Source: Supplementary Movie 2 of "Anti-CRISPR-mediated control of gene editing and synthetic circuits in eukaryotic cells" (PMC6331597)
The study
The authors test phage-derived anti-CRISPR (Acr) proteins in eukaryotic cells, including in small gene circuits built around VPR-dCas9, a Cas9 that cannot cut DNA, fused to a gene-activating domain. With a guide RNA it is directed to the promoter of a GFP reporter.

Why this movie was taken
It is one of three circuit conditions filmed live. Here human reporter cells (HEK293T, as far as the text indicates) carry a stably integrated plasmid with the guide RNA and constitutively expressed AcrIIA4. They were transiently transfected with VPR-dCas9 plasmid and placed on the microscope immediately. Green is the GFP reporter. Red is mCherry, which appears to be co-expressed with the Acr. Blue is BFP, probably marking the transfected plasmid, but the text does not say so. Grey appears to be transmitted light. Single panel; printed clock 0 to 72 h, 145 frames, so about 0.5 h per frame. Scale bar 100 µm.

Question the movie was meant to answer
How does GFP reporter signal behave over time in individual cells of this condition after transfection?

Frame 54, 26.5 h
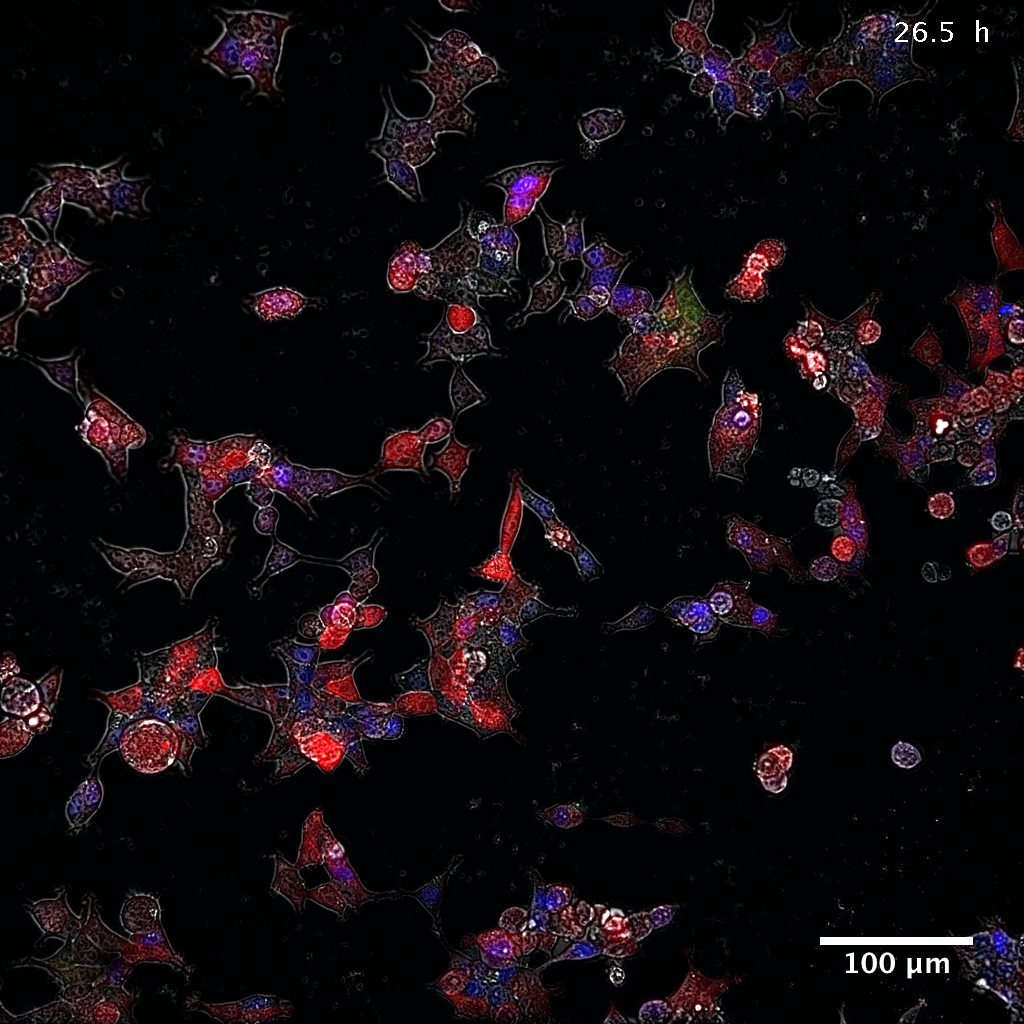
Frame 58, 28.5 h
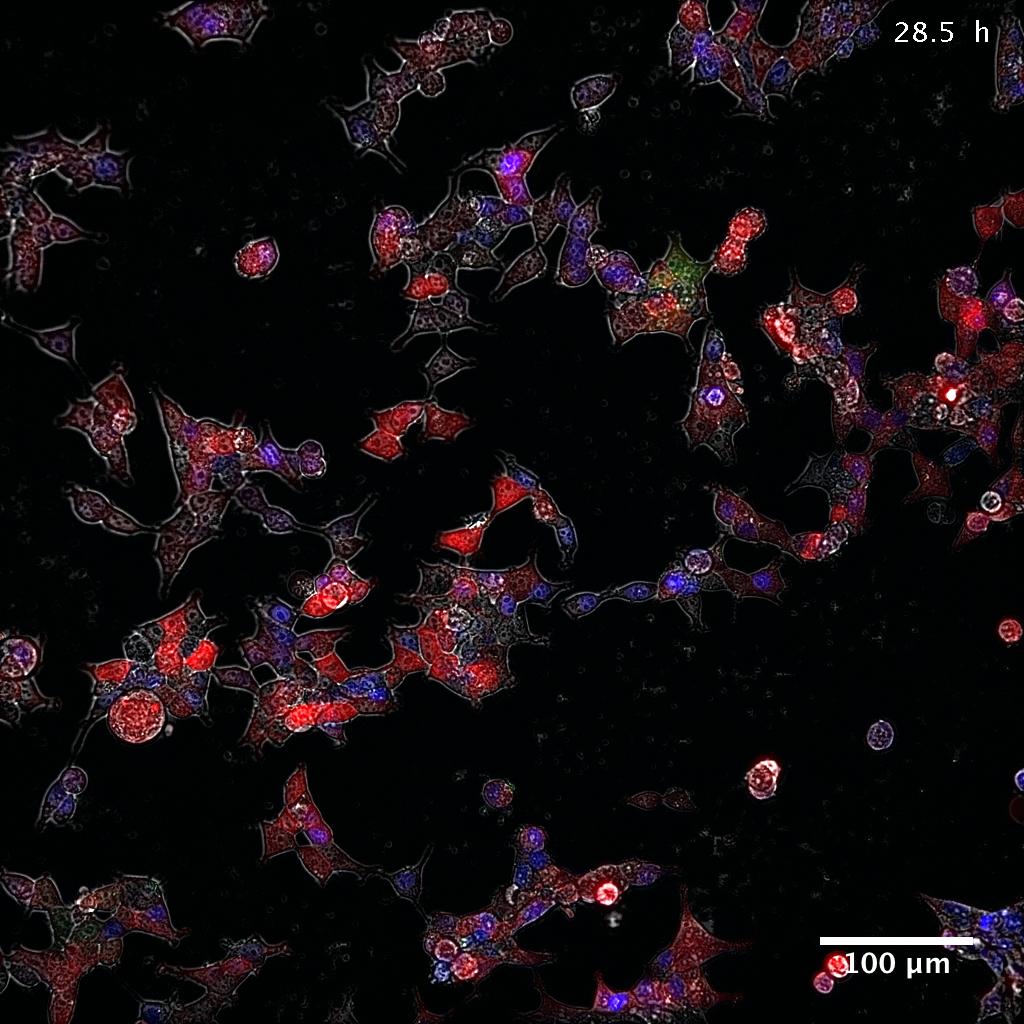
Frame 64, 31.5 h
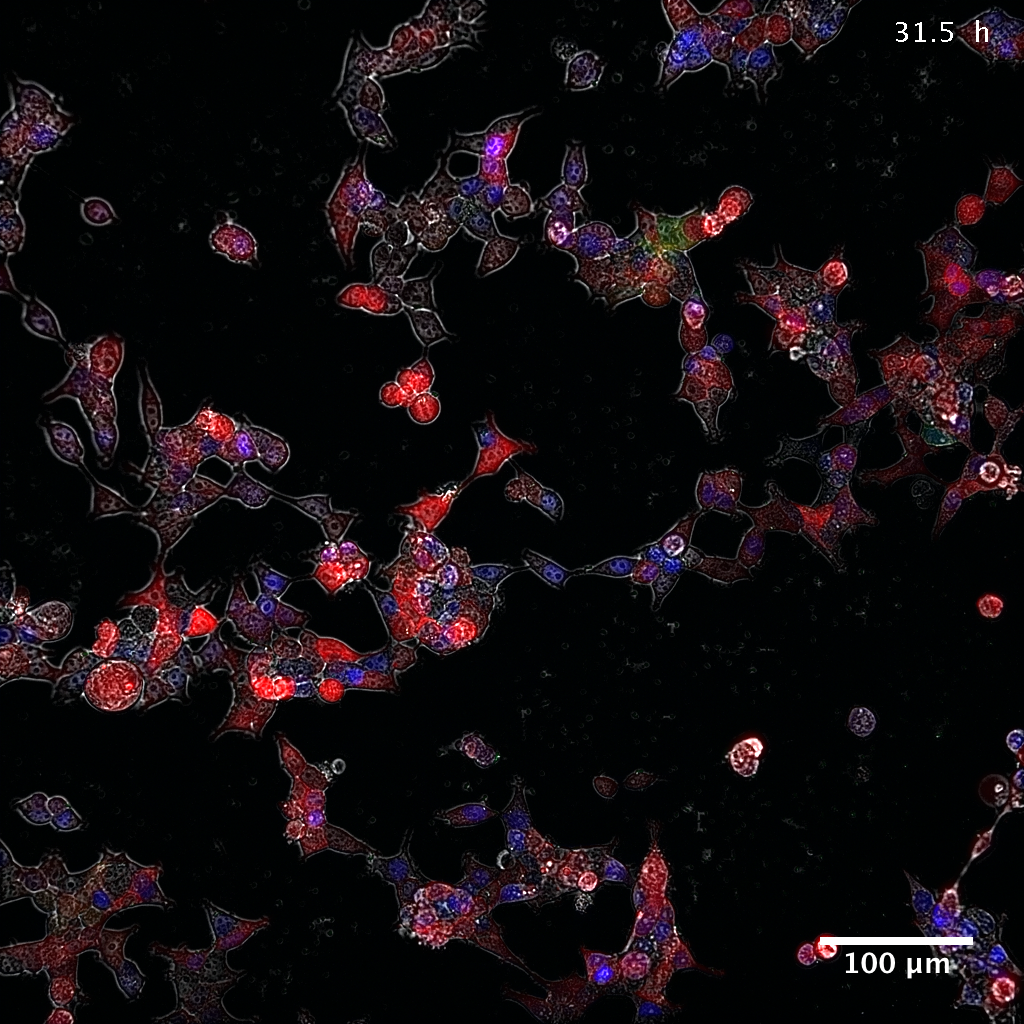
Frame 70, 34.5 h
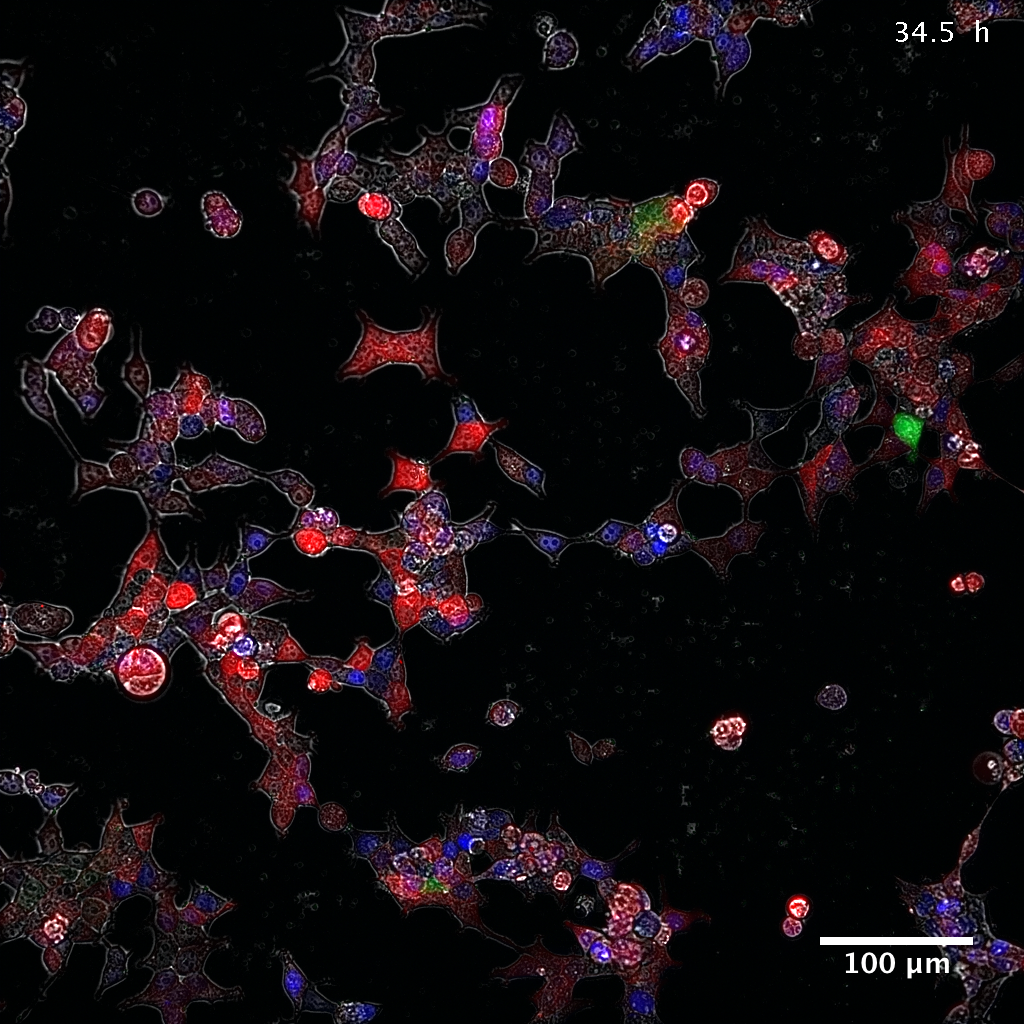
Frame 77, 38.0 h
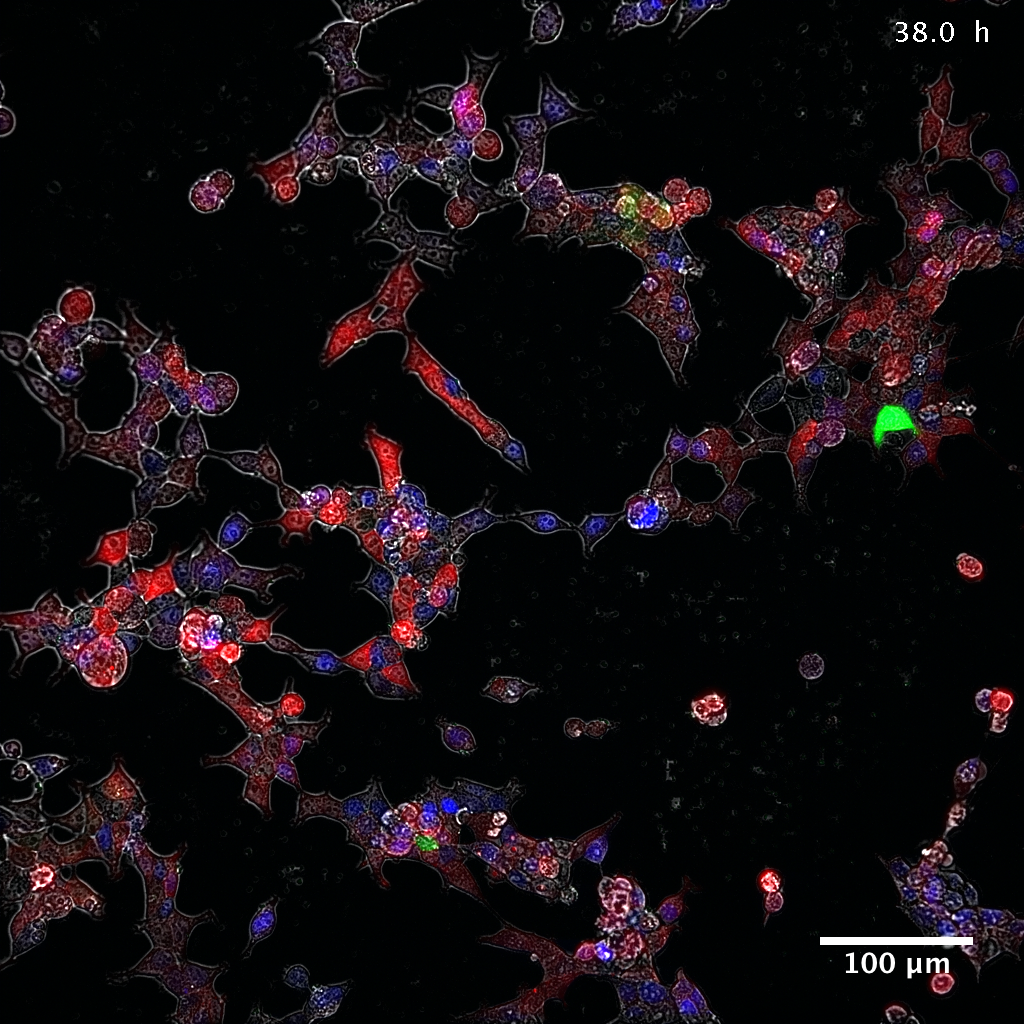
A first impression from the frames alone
BFP-rich, mCherry-poor cells stay GFP-dark beside escapees, which argues against whole-cassette loss as the escape route. Seen: several clearly BFP-positive cells with little visible mCherry never gain GFP, including cells next to the second escapee after 55 h. A simple activator-versus-inhibitor balance predicts that these should fire. Background: the guide RNA and AcrIIA4 sit on the same integrated plasmid. Inference: losing or silencing the whole cassette would remove the guide as well as the inhibitor, leaving the cell dark whatever its VPR-dCas9 dose. An escapee would then need selective loss of Acr expression while the guide stays on, or a true activator surplus. This could explain why escape is so rare and why low mCherry predicts it poorly. My notes offered cassette loss as an alternative without this constraint.

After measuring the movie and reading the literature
Dark activator-positive cells do not reveal escape route
Many cells carrying the gene activator but showing little of the red inhibitor marker stay dark for many hours, but the brightest escaping cell came from this same class and similar dark cells occur where there is no inhibitor, so the dark cells cannot tell us how escape happens.

First, what could not be tested: guide RNA and AcrIIA4 are invisible in these movies, and the rate comparison that might have stood in for them did not discriminate. The cause of darkness is therefore inferred.

In this circuit BFP sits inside the activator, while the guide (U6) and mCherry-P2A-AcrIIA4 (CMV) share one integrated plasmid. Blue reports activator; red is a proxy for inhibitor output, not for guide.

The pattern is real. Of 38 automated tracks of blue, red-poor cells lasting at least 15 h, 37 show no firing, and the other is a mislink. At most 27 are present at once, and some are dying. Two bridge cells stay dark for 40-45 h. A blue, red-poor cell touching escapee 2 stays dark while its neighbour lights. Redder cells are dark too.

'Never' fails for the class. Escapee 1, one of two examined, was blue-positive, had the lowest red of about a hundred BFP nuclei and only 12th-23rd percentile BFP just before firing. Escapee 2 had faint red and little BFP, so it does not clearly repeat this.

Does darkness argue against whole-cassette loss as the escape route? The logic is sound on its own: no guide, no activation. The dark cells add little. AcrIIA4 represses the IFFL line with mCherry near zero, so red-poor cells may still hold enough inhibitor. And Movie 1, without inhibitor, has blue, red-poor cells dark for 12-29 h (#25, #26) and an mCherry-bright blue cell dark for 20 h (R25). Visible activator does not guarantee firing there.

Results against my reading: in Movie 1 only 1-2 of 27 red-poor tracks visibly fired, so I cannot claim that dim red usually leaves a working guide; redder tracks gave 0-1 of 27, with short windows. The automated score failed its sham. The authors report no loss of Acr expression over months.

The best reading is a mixture: mostly inhibitor below display level but sufficient, plus cells dark for other reasons. A bulk-sorted, low-MOI line makes this plausible, and partial silencing of multi-gene insertions in HEK293T is published (PMC7844226). The source gives the map and the small-amount result, and Supplementary Fig. 9b shows a late rise in mean Acr GFP above the model, but no joint three-colour analysis.

Left open, for one cell: escapee 1 fits very low inhibitor output with the guide still on. A green clone present from the start shows that green can arise otherwise. A real pattern and a sensible constraint, with weak discriminating power.

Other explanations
1. Whole cassette absent or silenced in the dark cells: main cause about 0.2. For: red-poor dark cells without Acr in Movie 1 (#25, #26) and few red-poor firings there (1-2 of 27). Against: redder cells in Movie 1 fired no more often (0-1 of 27), so low red did not mark the dark cells; #11 is red-poor and fires.
2. Reporter silent or absent, or BFP-positive activator not functional: about 0.1 as main cause, likely a contributor. For: mCherry-bright, BFP-positive R25 dark for 20 h without Acr.
3. Delay or low activator dose: about 0.1. Against: 40-45 h dark at high BFP, while escapee 1 fired at 12th-23rd percentile BFP. For: short windows in Movie 1.
4. Dying cells: some tracks (about 3 of 12 inspected); not the bridge cells for most of their tracks.
5. Display or segmentation artefact: under 0.05. BFP is mostly nuclear, moves with cells and appears after transfection.
6. For escapees: leak or autofluorescence. A dim green-orange clone is there from the start and drifts through the field, so green need not mean guide-driven activation; this could apply to escapee 2, which has little BFP.

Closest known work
Nearest: PMC7844226 (opened, passages). Stably integrated multi-gene constructs in HEK293T split into double-negative, single-colour and double-positive cells by epigenetic silencing with the sequence retained. Same: one unit of a shared insertion can go silent while its neighbour stays on. Differs: AAVS1 knock-in, CAG promoters, no Acr, no Pol III guide.
PMC6331597 (opened, source): same cells, plasmid map, small amount of AcrIIA4 suffices; no stratification of dark cells.
PMC11669156 (opened, passages): stoichiometric AcrIIA4 inhibition of VPR-dCas9 in a HEK293T feedback circuit. Differs: closed loop, escape not studied.
PMC4417590 (abstract only): CMV lentiviral transgene silencing without provirus loss, in haematopoietic progenitors.
Left as new: only the single-cell description here of one low-mCherry, modest-BFP escapee among dark cells of the same class. No paper on this was found in six searches.

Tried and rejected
1. Automated firing rates in Movie 1 (44 of 88 BFP tracks 'on'): failed the sham, 180 of 296 BFP-negative mCherry-positive tracks also 'on'; mostly neighbour invasion, mislinks or undetected BFP.
2. By-eye scoring instead: 1 clean and 1 doubtful of 27 red-poor, 0 clean and 1 possible of 27 random redder tracks. No difference shown; median track for the redder set only 11 frames, so it neither supports nor excludes cassette loss. Scoring was not blinded.
3. My earlier statement that #0 and #11 show red-poor cells firing without Acr is narrowed to #11; #0 starts at red 36.
4. Automated escapee-1 track was a mislink, replaced by hand-placed ROIs.
5. A check returned no output. Late Movie 1 blue is confounded by GFP spill, so BFP dose was not compared between movies.

